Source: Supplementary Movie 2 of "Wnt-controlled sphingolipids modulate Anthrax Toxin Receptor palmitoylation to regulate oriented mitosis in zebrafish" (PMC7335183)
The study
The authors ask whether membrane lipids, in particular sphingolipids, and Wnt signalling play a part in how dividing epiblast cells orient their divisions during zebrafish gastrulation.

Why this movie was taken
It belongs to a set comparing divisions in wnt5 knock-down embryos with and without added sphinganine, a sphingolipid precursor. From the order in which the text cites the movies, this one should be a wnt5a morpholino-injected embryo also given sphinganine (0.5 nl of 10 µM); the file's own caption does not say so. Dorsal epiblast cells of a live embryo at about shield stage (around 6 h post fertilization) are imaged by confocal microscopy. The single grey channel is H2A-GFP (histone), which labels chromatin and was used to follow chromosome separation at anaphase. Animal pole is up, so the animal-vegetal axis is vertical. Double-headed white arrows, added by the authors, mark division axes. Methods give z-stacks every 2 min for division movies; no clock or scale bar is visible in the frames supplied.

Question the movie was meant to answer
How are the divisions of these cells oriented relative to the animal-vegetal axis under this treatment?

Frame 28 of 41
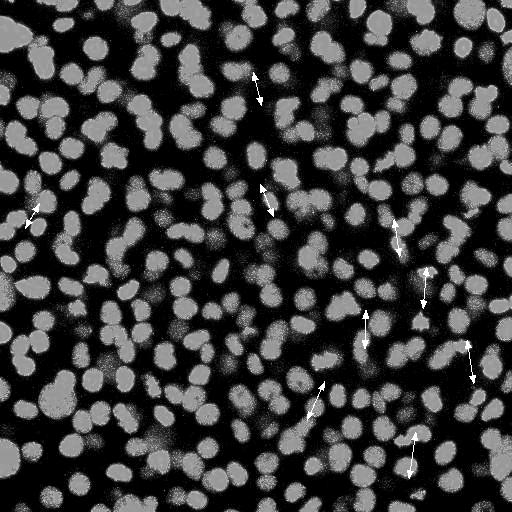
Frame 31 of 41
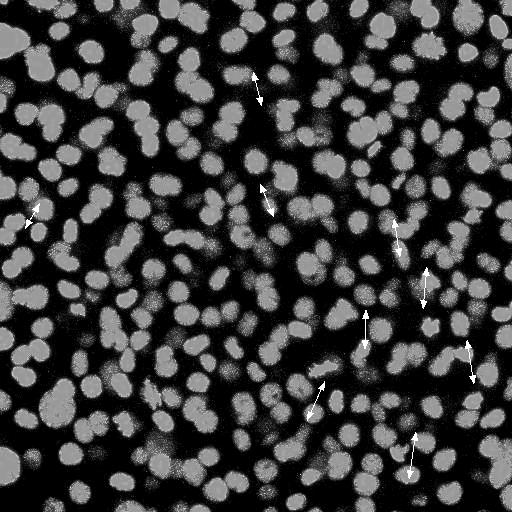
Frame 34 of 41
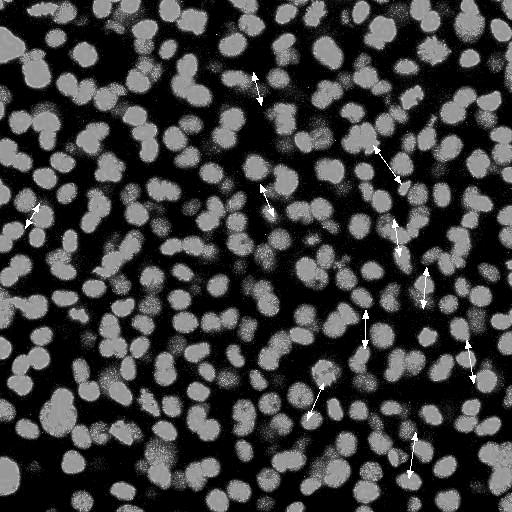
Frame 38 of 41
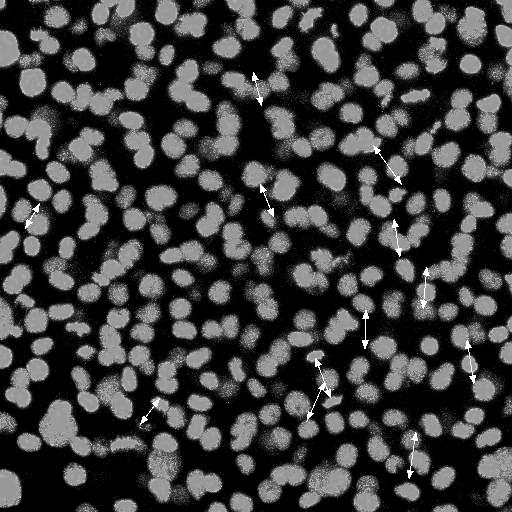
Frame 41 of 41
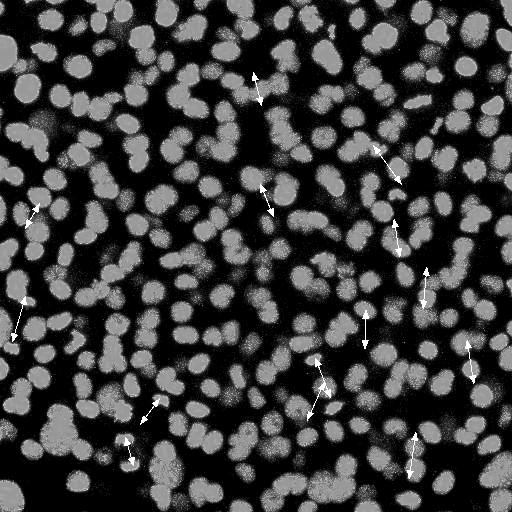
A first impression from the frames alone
A vegetal daughter leaves the imaged layer after anaphase and returns as a compact nucleus about eight frames later. Seen: the star-shaped mass splits at frames 26-27. The vegetal H2A-GFP set fades by frame 28 and is only a faint patch through about frame 34. It then brightens at nearly the same place relative to its animal sister and is a compact, clear nucleus from about frame 36 to 41. The animal sister stays bright throughout. Inference: the division was tilted in depth, or the daughter was displaced inward, and the daughter then moved back into the layer. That would correct orientation after division rather than through the spindle. The background does not mention this, and this division carries no author mark. If depth-tilted divisions are left unmarked, the marked set would look better aligned in-plane than the tissue really is. In other epithelia, displaced daughters can reinsert into the layer; whether that happens here is unknown.

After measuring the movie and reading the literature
Newborn cell nucleus fades, then reappears beside sister
In two dividing cells, one in each of two movies of early zebrafish embryos, one daughter nucleus faded from the imaged layer just after the chromosomes separated and reappeared beside its sister several frames later, most simply because it moved out of the layer and back.

The tests that would prove a depth excursion, z-position of both daughters and a membrane marker, cannot be run on these flat chromatin movies. What can be said is this.

In one cell of the main movie, a rounded plate elongated and split at frames 26-27. Both chromosome sets were bright at first. The vegetal one then fell from 151 to 55 grey levels, stayed at 49-80 to frame 34, and was back at 150 by frame 36, while its sister held 152-157. Frame brightness and drift were steady. A blind tracker linked it as one object, and 1 of 1045 tracks behaved this way. The observation is confirmed.

One more cell, in 1 of 5 other movies, repeats it more clearly. In Supplementary Movie 3 (wnt5b morphant by citation order) a face-on ring splits with almost no sideways gap; one set falls to near background at frames 12-13 and returns by 17-18, compact and as bright as its sister, as their gap widens from 11 to 39 px. This display is not clipped. Total: 2 cells, 2 of 6 movies, no rate and no treatment comparison.

The most likely reading is a depth-tilted division whose daughter came back. Several results do not help it. In the main cell the sister gap narrows on return, 32 to 23 px, so the widening expected of an axis swinging into the plane appears in 1 of 2 cells. Other marked divisions with rounded plates show no obvious fading, and one with a bar-like plate has a fading daughter that does not return before the film ends. Sister separations are too loose to show foreshortening. Radial mixing, nuclear movement and, less likely, replacement by another nucleus remain open.

The idea that tilted divisions go unmarked does not hold as a rule: one marked division in this movie has a fading daughter, and the Movie 3 case was marked after return, about seven frames after splitting. The main case stayed unmarked, and a weaker bias was not tested. When the published angles were read is unknown.

Figs 2 and 4 plot in-plane angles only, and the text, Methods and supplement passages I read do not mention depth. The nearest paper opened shows telophase correction of oblique divisions in mouse epidermis; reintegration of misplaced cells is known in fly follicles. What is left as new is a possible zebrafish instance in two cells. The authors' z-stacks would decide it.

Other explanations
Shares add to 1 with the best explanation (0.5). (1) Nuclear movement inside a daughter that kept its place, or swelling of the telophase nucleus back into the slab: 0.17. For: chromatin label only; main cell's sister gap shrinks. Against swelling alone: Movie 3 nucleus returns compact and as bright as its sister. (2) Ordinary two-way radial mixing of deep cells that happens to follow division: 0.15. For: such mixing is known in earlier stages; an interphase nucleus in Movie 3 dims for about ten frames and returns as it condenses. Against: both cases start at anaphase. (3) A different nucleus rises after the daughter is lost: 0.1. For: one-way fades (25) and emergences (21) are common; the Movie 3 daughter falls to near background at f12-13. Against: continuous main track, steps 5 px or less; compact returning chromatin in Movie 3. (4) Focus, bleaching, display, dying chromatin or other: 0.08. Against: sister and frame statistics steady; nucleus persists.

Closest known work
Nearest, opened: PMC6959978, mouse epidermis: 30-40% of divisions are oblique at first and are reoriented in telophase, mostly within 30 min, to planar if basal contact is kept. Same: daughter position changes after anaphase on a similar time scale. Differs: true depth angles and membrane marker there; two chromatin-only cells here. Left as new: only a possible instance in zebrafish epiblast. PMC6918751 (opened): states, citing Bergstralh 2015 (not opened), that fly follicle cells born outside the epithelium reintegrate; different organism, monolayer. PMC3744077 (opened): two-way radial intercalation of zebrafish deep cells to 50% epiboly, tracked only between mitoses. PMC3102083 (opened): zebrafish epiblast sisters may stay tethered after mitosis; a possible means. PMC3332010 (abstract only): epithelial spindles held in plane by opposing apicobasal forces. Searches 24-26, 29-31, 35, 36, 39 showed no zebrafish epiblast report; the search covers titles and abstracts only.

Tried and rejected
Global focus or intensity change (steady). Identity swap (unlikely but not excluded). Strict exclusion of tilted divisions from marking (counterexamples). Plate shape as a predictor of fading: failed, see numbers. Foreshortening: arrow lengths for, part of the automated sister separations against; undecided. Pre-division window in a check was misplaced and discarded. Window maxima for the marked fading division (142-173 at f38-41) showed no fade because neighbours and the arrow fall inside the window; that fade rests on images only. Arrow detector found 12 marks and missed at least two visible ones (f37 and f41). Movie 3 track 712 is an interphase nucleus that dims and returns on entering mitosis. Two 2-dim-frame hits in Movies 1 and 3 were not inspected. Treatment comparison impossible with one case each.

